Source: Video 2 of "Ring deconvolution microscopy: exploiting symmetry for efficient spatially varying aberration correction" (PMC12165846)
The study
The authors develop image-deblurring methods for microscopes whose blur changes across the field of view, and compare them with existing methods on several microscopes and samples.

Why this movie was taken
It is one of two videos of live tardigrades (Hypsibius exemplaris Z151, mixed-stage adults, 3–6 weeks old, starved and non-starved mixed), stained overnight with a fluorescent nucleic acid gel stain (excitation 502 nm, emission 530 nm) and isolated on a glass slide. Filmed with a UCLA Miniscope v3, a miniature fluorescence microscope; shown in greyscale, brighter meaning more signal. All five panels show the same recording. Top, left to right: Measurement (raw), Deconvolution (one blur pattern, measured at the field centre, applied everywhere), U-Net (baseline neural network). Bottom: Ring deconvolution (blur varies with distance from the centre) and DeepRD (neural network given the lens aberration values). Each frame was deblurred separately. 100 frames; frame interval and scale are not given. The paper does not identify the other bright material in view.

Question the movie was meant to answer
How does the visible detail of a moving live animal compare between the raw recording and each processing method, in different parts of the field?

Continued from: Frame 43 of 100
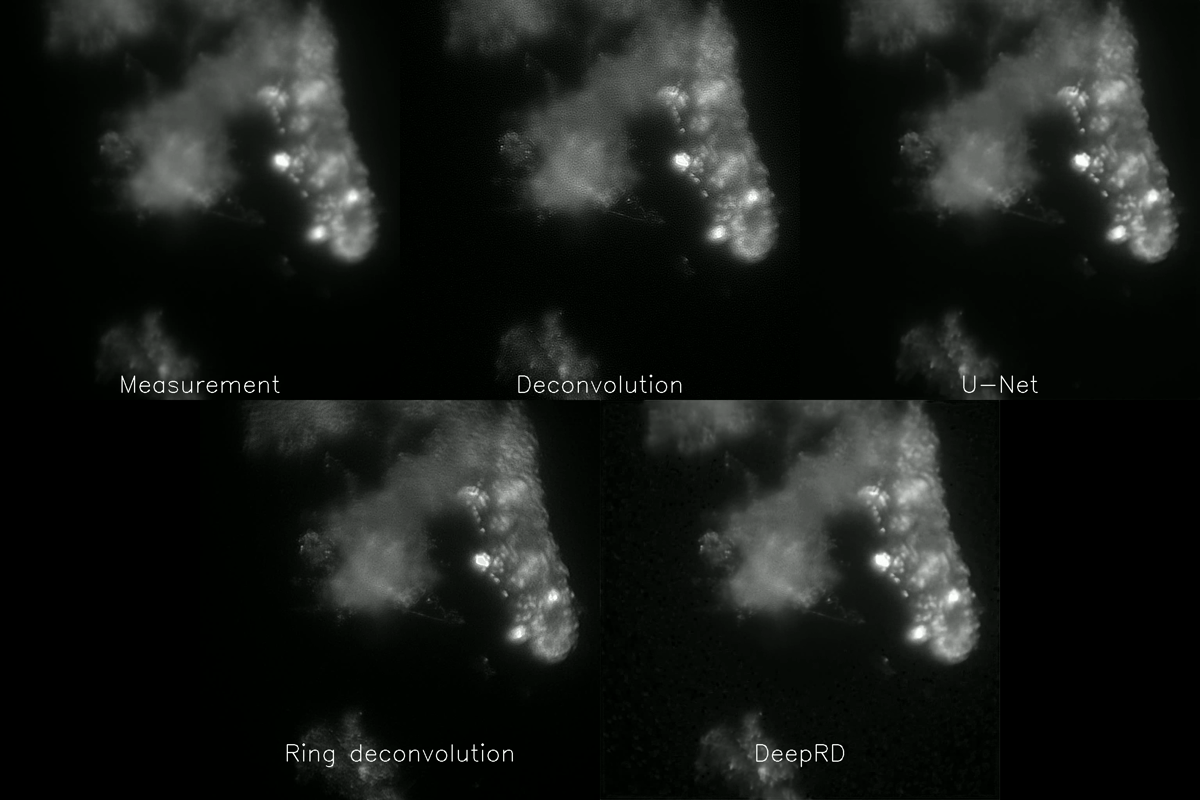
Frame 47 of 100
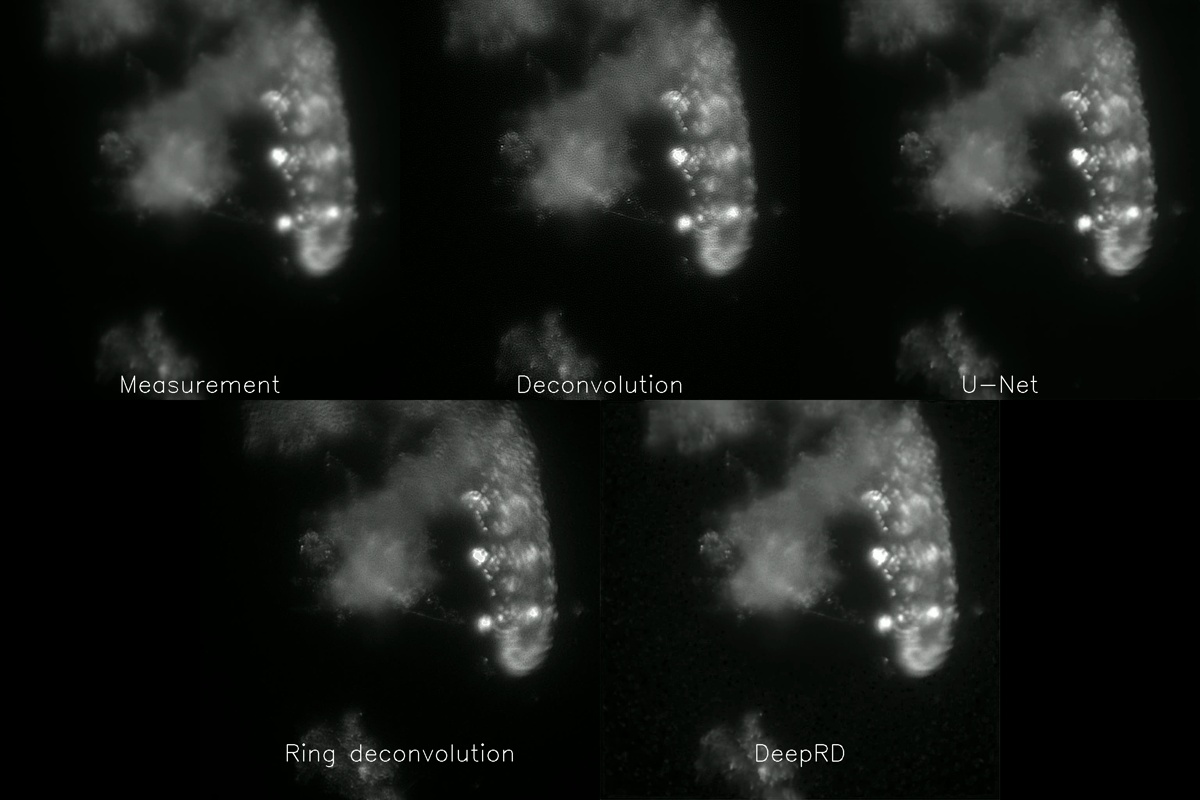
The tardigrade now swings two legs, the middle one as well as the lower one, independently of its trunk. Through frame 45 the middle and lower ventral clumps converge, closing over a third of their gap, even as the rounded end reaches slightly farther out. They part again by frame 46 as the lower clump swings back toward that end. Trunk shortening would not move them this way, so leg muscles probably pull each one separately. The middle leg reaches toward the rounded end at frame 45, one frame before the lower leg does.

The upper clump stays nearly still, perhaps a resting or gripping leg. From frame 46 the lower half bends ventrally again, leaving the back smoothly convex; ventral muscles probably contribute. The lower clump ends beside the debris thread, but contact is unproven.

The spot across the trunk level with the lower clump dims at frames 44 and 45 and is bright again by frame 47, with a fainter one still level with the middle clump. An opposite leg stepping would do this, as would slight rolling of the trunk.

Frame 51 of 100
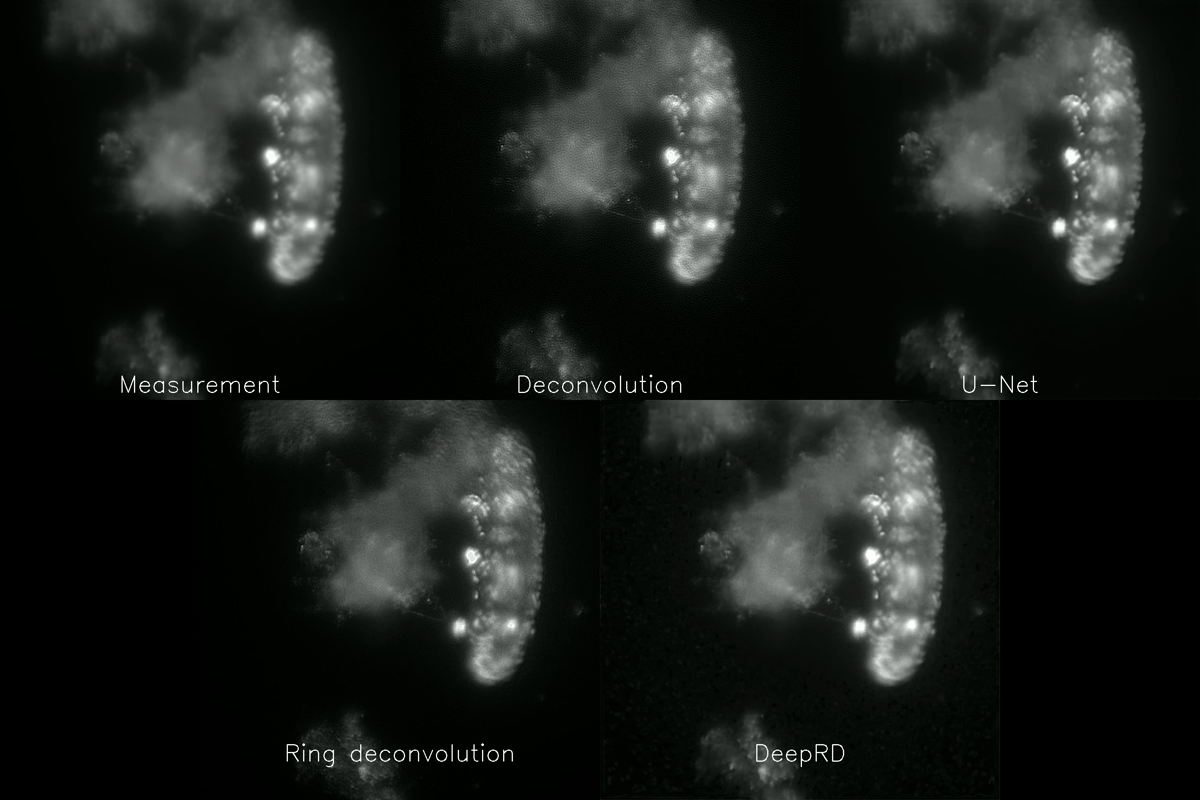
The tardigrade appears to be stepping. Its trunk creeps toward the rounded end and tilts ventrally, bringing the upper end fully into view, while the upper ventral clump stays nearly fixed and the body slides past it. That suits a planted leg. The middle clump swings toward the rounded end by frame 49, then returns over two frames. The lower clump first flattens against the trunk, swings the same way at frame 50, and projects freely by frame 51. The lower leg has now reached toward the rounded end at frames 39, 43, 46 and 50, so leg muscles probably drive a rhythm of three to four frames, unless the recording misses faster steps.

In walking tardigrades, steps usually pass from rear to front on each side (PMC8427173). The middle leg again swings one frame before the lower one, as at frames 45 and 46. With the trunk's advance, this order makes the rounded end probably the head, though backing up is possible.

The spot across from the lower clump fades at frame 48 and is bright again at frame 51, as an opposite leg stepping or the trunk rolling would produce. The upper end advances more than the rounded one, so slight shortening probably contributes.

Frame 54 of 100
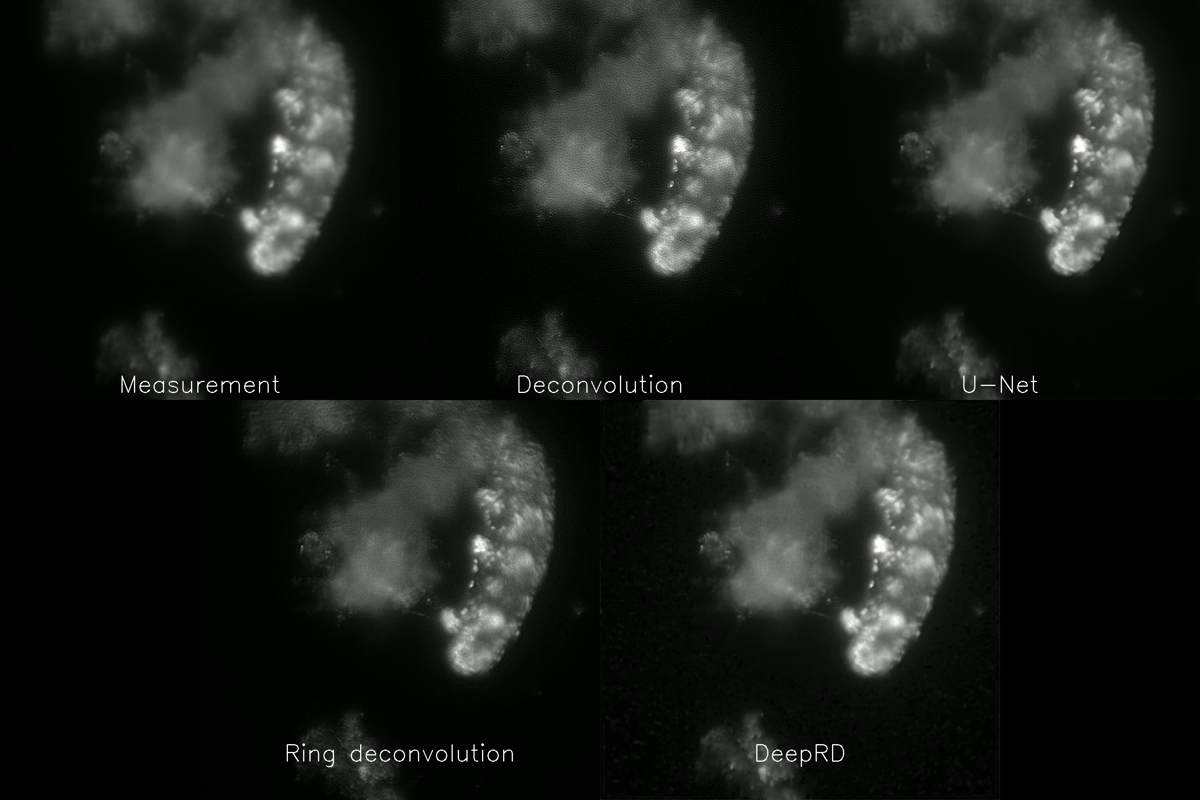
The tardigrade pauses its advance, takes another step with the lower leg, then curls ventrally. The lower clump swings toward the middle one at frame 52 while the trunk barely shifts, then returns beside the rounded end by frames 53 and 54, again pointing to muscles within the leg. Most of the bend comes in the final step: the rounded end tucks ventrally as the mid-trunk bulges dorsally, so ventral longitudinal muscles probably shorten against the pressurised body.

The upper clump, steady until then, is carried dorsally with the trunk and opens into a loose ring of spots. The leg I called planted has probably released and turned end-on, though rolling would look similar. The upper end also shifts back, away from the rounded end, so the advance is not sustained and my head assignment weakens.

The spot across the trunk fades at frame 52; a spot at the same level, nearer the middle of the trunk, is present by frame 53, so the animal has probably rolled slightly. Interior patches form distinct rounded groups, including the one between the middle and lower legs that may be a ganglion. The rounded end again shows a bright rim around a darker centre; the rim alone does not identify a pharynx.

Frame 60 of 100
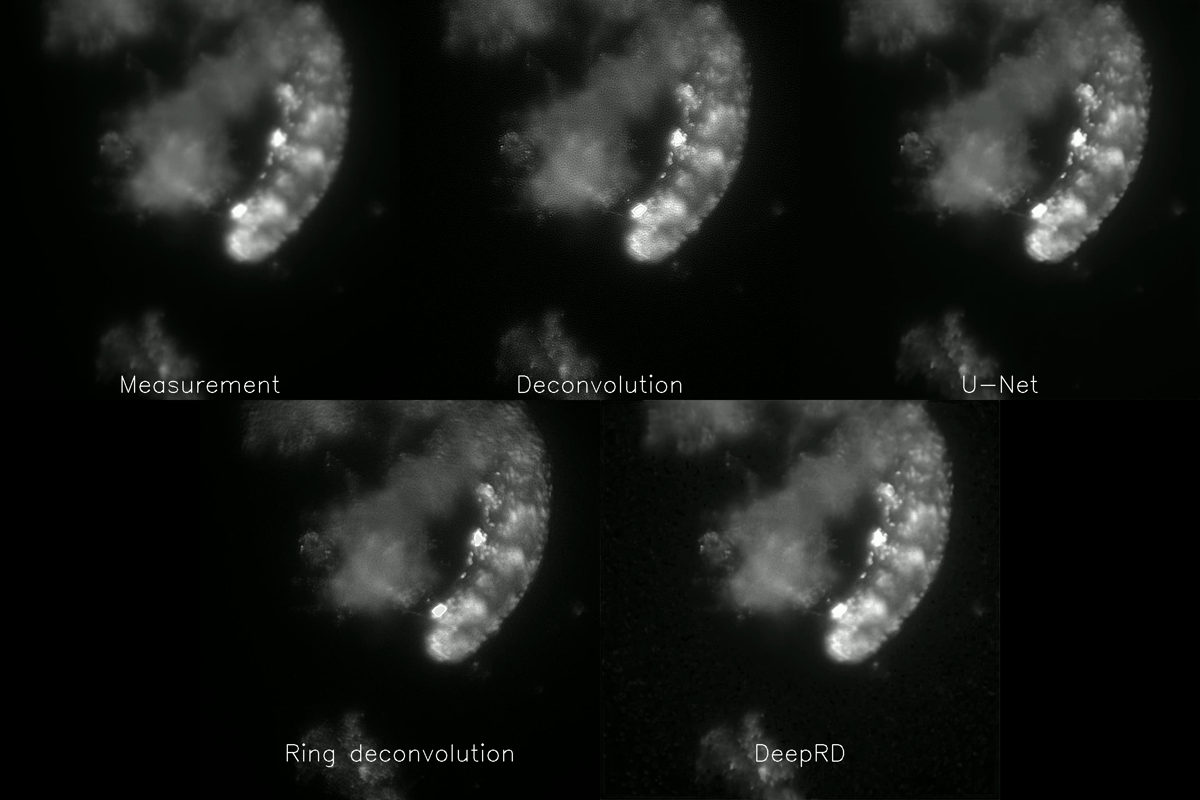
The tardigrade keeps stepping without travelling, now with all three visible legs, then curls farther ventrally. At frames 55 and 56 the middle and lower clumps converge to less than half their former gap while the back straightens, then part by frame 57. At frame 58 the upper clump gathers into a compact spot, swings toward the middle one, then largely returns. The lower clump flattens against the trunk at frame 59 and reappears as a sharp spot at frame 60. The upper swing supports my reading that this leg had been released, with separate muscles moving each leg.

From frame 58 the rounded end tucks ventrally and the back bows, probably by ventral muscle shortening. The trunk gains no ground toward that end, so the legs are probably slipping; on stiff agarose this species often loses its grip and cannot walk (PMC11410187).

The lower leg keeps its three- to four-frame rhythm, reaching toward the rounded end at 54, 57 and 60. The middle leg reaches at 56, just before the lower one, as in earlier steps, which would be rear-to-front if the rounded end is head. The upper leg's later swing does not complete that wave. The rounded end's dark centre fills in by frame 60, probably through rolling or a change in depth.

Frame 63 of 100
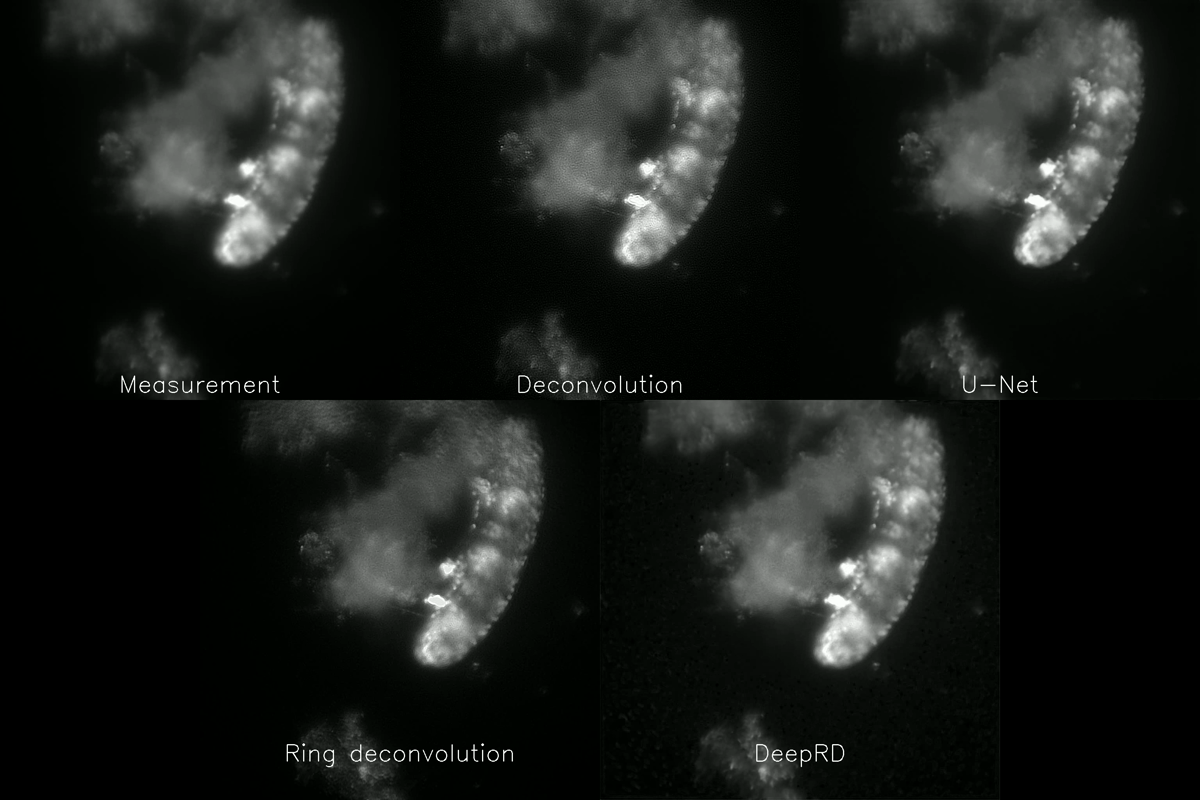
The tardigrade appears to get a foothold and creep toward its rounded end, after stepping without progress. The lower leg swings away from the trunk by frame 61, then its bright clump stays almost fixed beside the debris and thread through frame 63 while the rounded end edges past it. That suits claws catching debris, which would offer better grip than glass, though contact is still not resolved. The middle leg follows: it smears into a broad glow against the trunk at frame 62, probably as it swings through another depth, and projects as a compact clump closer to the lower leg by frame 63. The upper clump hardly moves as the upper end draws into view, so it may be a second anchor.

The upper end advances more than the rounded end, so longitudinal muscles probably shorten the trunk between footholds. The renewed advance modestly favours the rounded end as head. The lower leg is planted while the middle one swings; neighbouring legs on one side usually avoid swinging together (PMC8427173). Which leg leads depends on where a repeating cycle is entered, so this one pair of steps says little about direction. The rounded end's dark centre has returned.

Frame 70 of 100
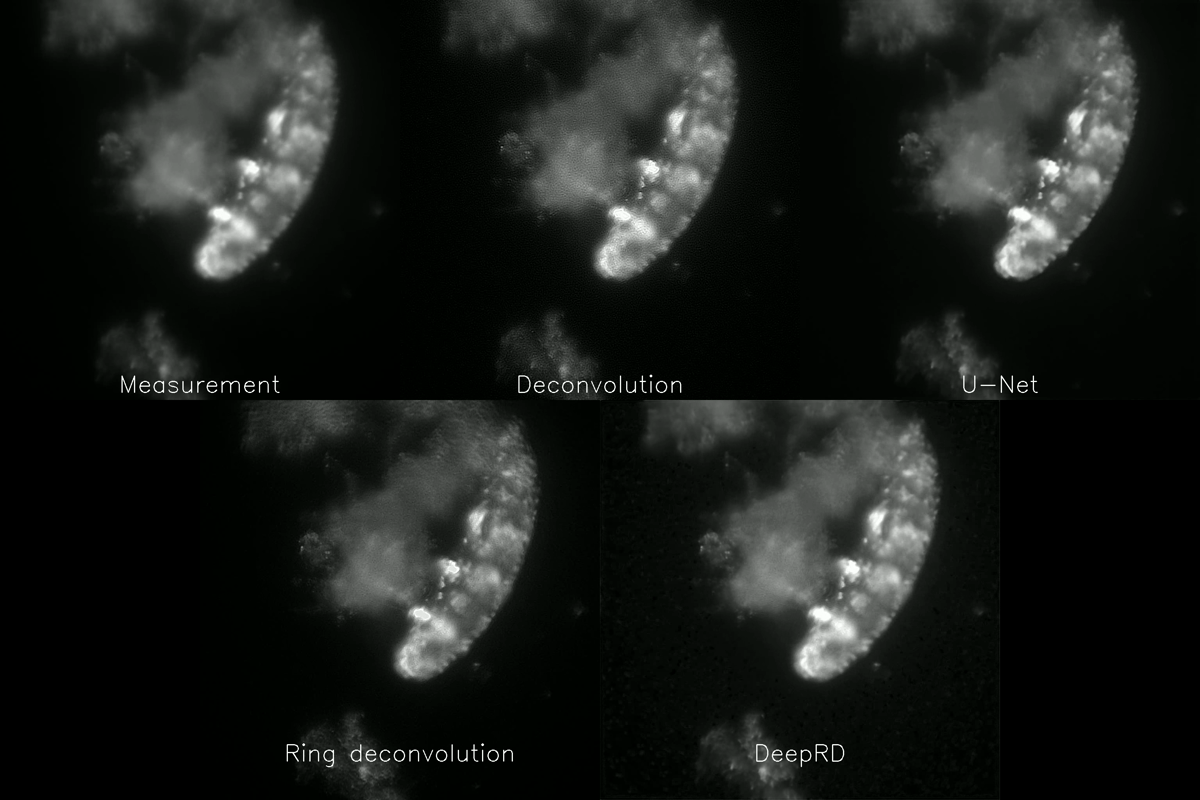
The tardigrade is creeping toward its rounded end, with three legs stepping along the ventral side. Its upper end draws in through frame 65, looking blunt, and tapers again by frame 67, while the rounded end keeps edging outward. Longitudinal muscles probably shorten the trunk, and body-fluid pressure then helps re-extend it.

The lower leg holds near the debris through frame 65, then swings outward toward the rounded end at frame 66. The middle leg first sweeps the opposite way to the trunk, as expected of a backward power stroke that partly slips. It swings back by frame 68, probably its recovery stroke. The upper clump, long nearly fixed and granular, gathers into an elongated spot and swings the same way at frame 70.

This is the clearest three-leg sequence so far, supporting muscle-driven, coordinated stepping. Taken alone it passes away from the rounded end, opposite to the usual rear-to-front order if that end is the head. However, the middle leg had already swung forward at frame 63, so the lower and middle legs are roughly alternating and their order is ambiguous. The steps are also slower than the earlier three- to four-frame rhythm, as expected if legs stay planted longer when they hold. Backing up or an irregular gait on a slippery surface remains possible.

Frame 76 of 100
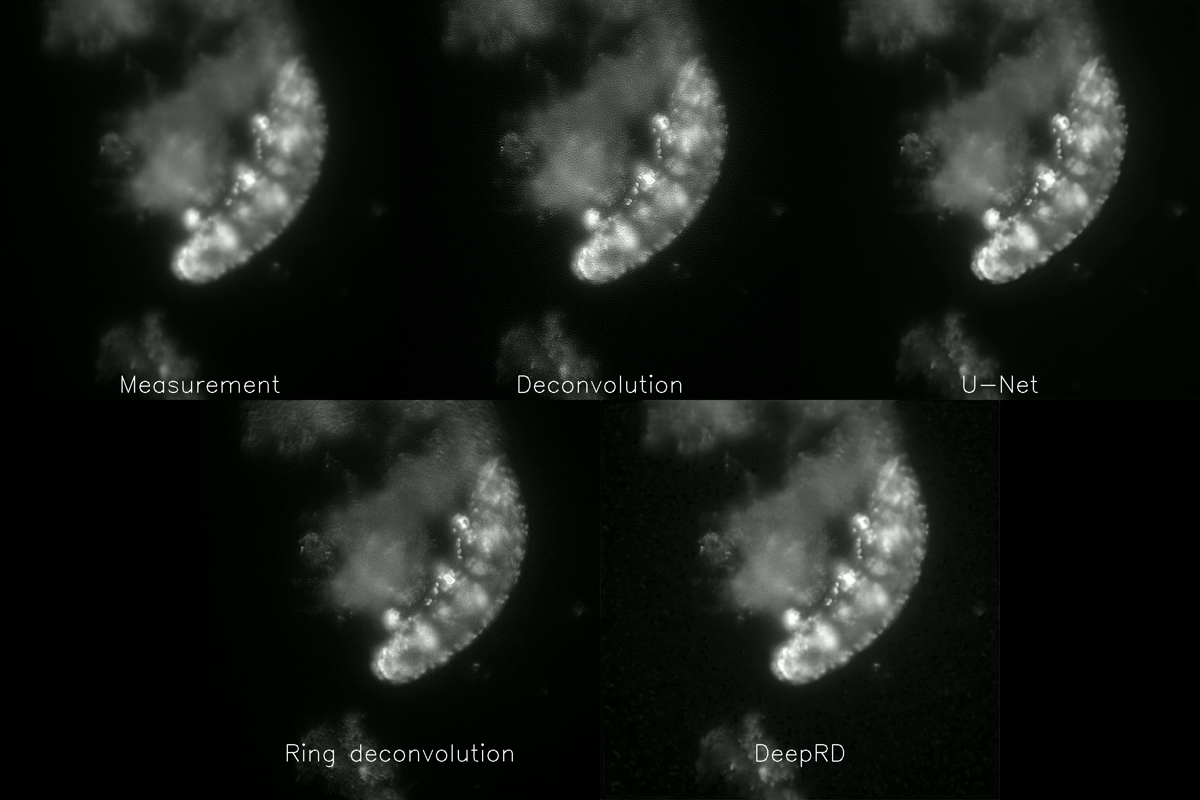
The tardigrade makes its clearest advance toward the rounded end, gaining roughly a tenth of its length there while the upper end draws in farther. The upper leg swings away from the trunk at frames 71 and 72. From frame 73 its clump stays nearly fixed, trailing a string of puncta to the body, and the middle clump barely moves throughout. The trunk slides past both, so they probably serve as footholds while leg and longitudinal muscles pull the body along.

The lower leg then steps: it merges into a broad glow against the trunk at frames 74 and 75, then projects ahead as a compact clump at frame 76. It last swung out near frame 67, so its stepping is recurrent.

The upper end looks narrow and frayed, perhaps from backward-directed hind legs. With three legs ahead of it, that would suit the rounded end as head and weaken backing up, although no fourth leg is resolved.

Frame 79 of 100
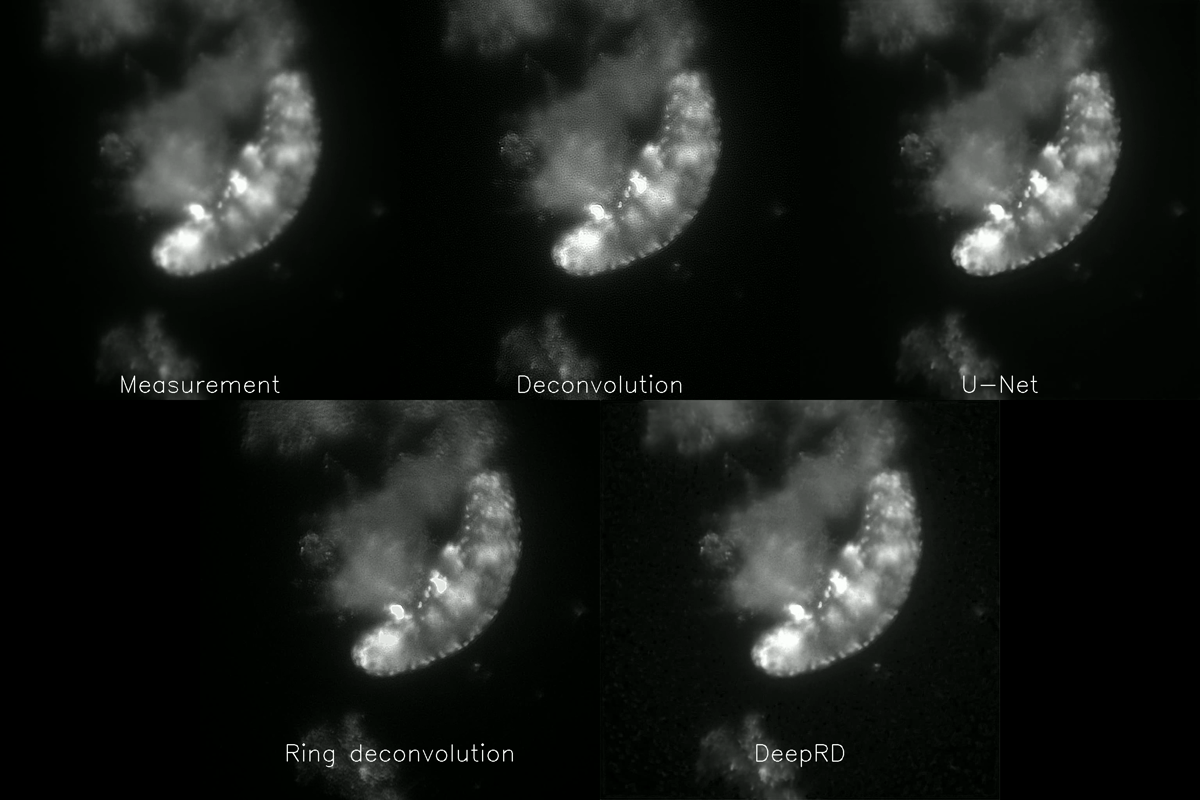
The tardigrade keeps creeping toward its rounded end, which gains almost another tenth of body length, by pulling itself past a foothold. The lower leg makes a last small adjustment at frame 77. Its clump then becomes compact and stays fixed through frame 79 while the rounded end slides past. This is the best evidence so far for a gripping leg, probably holding while its own muscles and the trunk's longitudinal muscles draw the body forward.

The upper leg stays nearly in place through frame 78, then swings abruptly toward the middle clump at frame 79, closing over a third of their gap. It probably released its grip once the trunk had moved ahead, and its swing exposes a row of puncta along the ventral wall behind it.

The upper end looks blunt and smooth from frame 77, so its earlier frayed look was weak evidence for hind legs. The sustained advance still favours the rounded end as head. Its dark centre fills in again, probably by rolling or a change in depth.

